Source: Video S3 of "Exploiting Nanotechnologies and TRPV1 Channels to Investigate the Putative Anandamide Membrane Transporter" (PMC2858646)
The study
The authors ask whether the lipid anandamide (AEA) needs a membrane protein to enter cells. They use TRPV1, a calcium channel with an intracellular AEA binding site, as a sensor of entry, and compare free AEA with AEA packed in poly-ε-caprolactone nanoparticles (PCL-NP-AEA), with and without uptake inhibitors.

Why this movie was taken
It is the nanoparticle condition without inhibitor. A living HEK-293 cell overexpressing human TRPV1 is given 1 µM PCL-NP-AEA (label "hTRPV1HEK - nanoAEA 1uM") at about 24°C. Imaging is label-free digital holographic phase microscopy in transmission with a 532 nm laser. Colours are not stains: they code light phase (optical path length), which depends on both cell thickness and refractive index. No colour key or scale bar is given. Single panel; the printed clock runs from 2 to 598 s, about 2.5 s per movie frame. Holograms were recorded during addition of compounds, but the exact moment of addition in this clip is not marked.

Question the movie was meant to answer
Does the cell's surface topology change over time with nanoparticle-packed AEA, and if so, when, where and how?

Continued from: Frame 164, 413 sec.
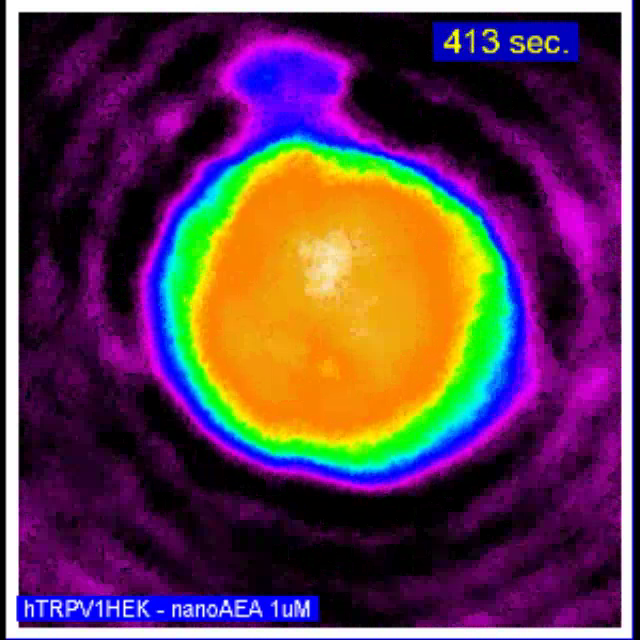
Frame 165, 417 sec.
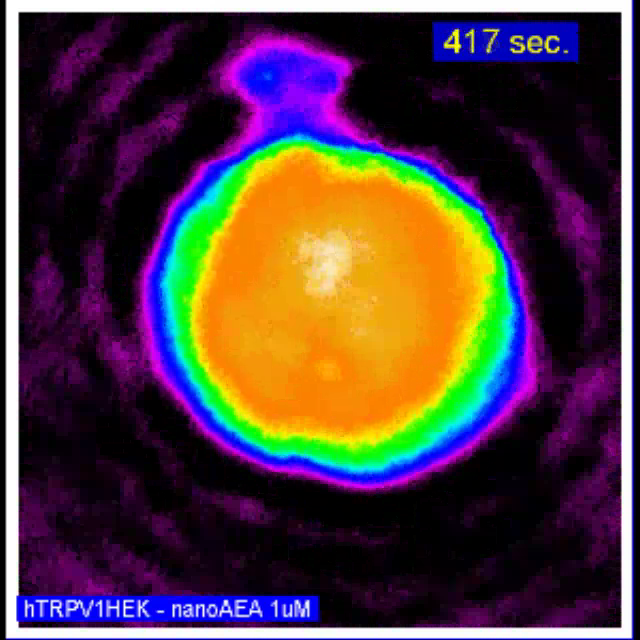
The cell keeps its overall form, but one flank of the body steepens slightly. Between the knob and the small flank point, the high plateau edges outward while the margin stays put or draws in a little. A falling background would shrink every contour, so it cannot explain the plateau's spread. Cortical tension is probably heaping cytoplasm up behind that edge, continuing the slow tightening seen up to 402 s, although the change is small and could be a brief fluctuation.

The flank point stays distinct as the halo around it fades, so it is probably a real corner of the cell, perhaps a residual attachment or a stiff patch of cortex. The knob keeps its length; its narrower neck and dimmer head largely follow the background, though a small dense focus remains on one side of the head.

The internal dip is slightly larger again as the background falls, as expected if its shallowing by 413 s was mainly a baseline effect. No new bleb opens, and TRPV1 activity remains unresolved.

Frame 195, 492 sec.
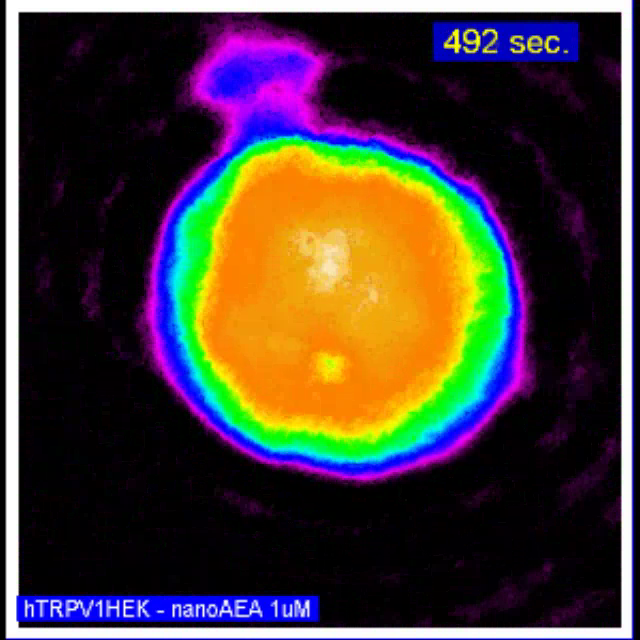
The cell is sliding its knob sideways along the body margin, so the cortex at its root is still slowly reorganizing. Head and neck shift together, mostly after about 442 s, away from the small flank point, the head by roughly 8% of the body's width. The plateau's shoulder under the neck bulges the same way while the central peak and internal dip stay in place, which argues against stage drift or rotation of the whole cell. Cortical actomyosin flow or uneven tension probably carries the neck; liquid flow could bend the head but would not so readily move the shoulder beneath it. The head's densest contents now sit on its leading side. The neck's fainter junction with the head at 478-492 s may be slight drainage, exaggerated by the falling background.

The dip regains its 402 s depth by 428 s and is deeper by about 453 s, although the background is no lower than at 402 s, so this deepening is real; the late background fall then exaggerates it. An enlarging vacuole or surface pit would fit. No new bleb opens.

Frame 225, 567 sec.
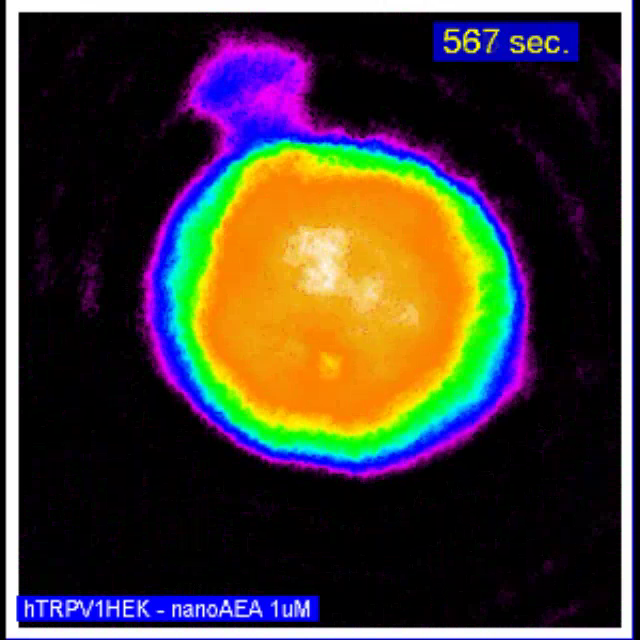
The cell keeps its surface quiet while cytoplasm builds up over its centre. The central peak widens in steps, and the second mound returns and extends toward the flank point. The internal dip shrinks and becomes shallower, mostly by 517 s. Both changes persist at 567 s, after the background has fallen back to about its 492 s level, so they are not only baseline. Organelles are probably shifting, or the dome is thickening as the cortex tightens. A vacuole or surface pit could be closing, but phase cannot say which.

The knob creeps a little farther the same way along the margin, with neck and head moving together and the dip staying put, so the sliding continues more slowly. The head's trailing side draws in slightly, and the neck is again filled on its leading side, which argues against the progressive drainage I considered at 492 s. Cytosol probably still exchanges through this stable neck. No new bleb opens, and TRPV1 activity remains unresolved.

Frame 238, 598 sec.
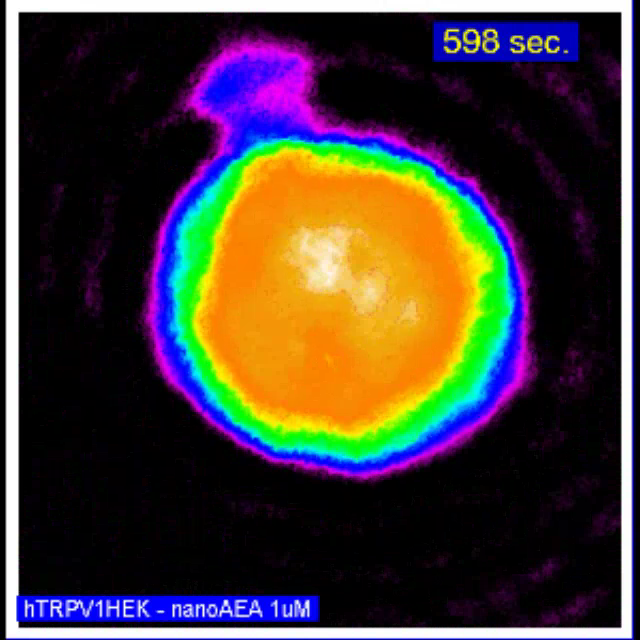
The cell ends the recording with a quiet surface while the last deep part of its internal dip fills in. The dip shrinks steadily, is small by 588 s and is only a speck by 598 s, though a shallow depression remains around it. The background may rise slightly, but the central peak does not widen with it, so the filling is probably local: a closing vacuole, a flattening surface pit, or organelles moving in. The central mounds otherwise hold, so the build-up seen by 567 s has largely levelled off.

The knob keeps its broad, filled neck and stops its sideways creep, apart from a tiny shift shared with the near flank. A stabilized cortex still fits best.

Across the movie, topology changed most in the first few minutes: faceting, reversible blebs, then one lasting protrusion. TRPV1-driven calcium entry could underlie this, but without a marked addition or an untreated cell here, it remains a guess.

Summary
This HEK-293 cell carries excess TRPV1, which admits calcium when anandamide reaches its intracellular site. Calcium can raise actomyosin tension and loosen membrane from cortex, but phase shows only thickness and refractive index together. The cell starts as a smooth dome (2 s) and becomes faceted by 17 s. It pushes out lobes from about 23-38 s, most simply read as blebs filled by pressurized cytosol. A flank bleb fills to about 57 s and collapses by 87 s; its neighbour swells at 58-63 s and shrinks by 107 s, probably as actin re-forms beneath the membrane. The upper margin grows again from about 138 s into a long protrusion that passes out of view by 152 s, then shortens to a knob by 233 s while the opposite corner of the body bulges; by 308 s the corner has drawn back and the body is rounder. The whole cell shifts by about a tenth of its width at 308-327 s without changing shape. The knob persists to 598 s, sliding along the margin mainly after 442 s. Meanwhile the sides steepen, with slow internal rearrangement but no new bleb, as if cortical tension and pressure were rebalanced.

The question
Yes, the surface topology changes, and the movie shows when and where clearly. Faceting comes first (2-17 s), then reversible lobes on one flank and the upper margin (23-127 s), then one lasting upper protrusion (138-598 s). Comparing 2, 87, 233, 308 and 598 s shows this best; 308, 402 and 598 s show the quieter late phase. How it happens is answered only partly: outgrowth, refilling and retraction are visible, while actin, myosin and calcium are inferred. Whether nanoparticle-packed AEA caused it is not answered by this movie alone, because addition is unmarked and no control cell appears in it. The same paper's other movies help: a cell given the same particles with the uptake inhibitor OMDM-1 stays unblebbed until about 239 s and then blebs, so onset is later there (Video S4). Another movie, labelled on screen as particles with OMDM-1 but listed as free AEA with OMDM-1, announces no events up to 1400 s (Video S2). With free AEA, several cells grow knobs from about 100 s (Video S1). These fit a drug-dependent response that the inhibitor delays, but each inhibitor movie follows one cell, and none of the four shows a vehicle, empty-particle or TRPV1-free control. None shows AEA entry or its route.

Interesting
First, the upper margin is reused and keeps a knob for over five minutes, whereas the flank blebs last about 45-50 s. Lasting knobs also form on cells given free AEA, so they are not peculiar to the particles. This site may have a weak cortex that later gains its own actin. I am sure of the difference, moderately sure of the cause; imaging actin, myosin and a membrane marker together, with myosin inhibition, would test it.

Second, one flank bleb loses a little optical path as its neighbour swells (58-63 s), even though the baseline is rising then, suggesting that pressure passes through a shared base. The neighbour gains several times more than the first bleb loses, so the body must supply most of the filling. My confidence in direct transfer is low; baseline-corrected phase with a cytosolic dye could track it.

Third, an internal dip beside the central mounds disappears by 7 s; a similar one, in nearly the same place, is compact by 293 s, deepest near 492 s and nearly filled by 598 s. It could be a vacuole or surface pit that closes and reopens, but whether it is the same structure is uncertain. Confocal imaging with membrane and fluid-phase dyes, beside untreated cells, would distinguish these.

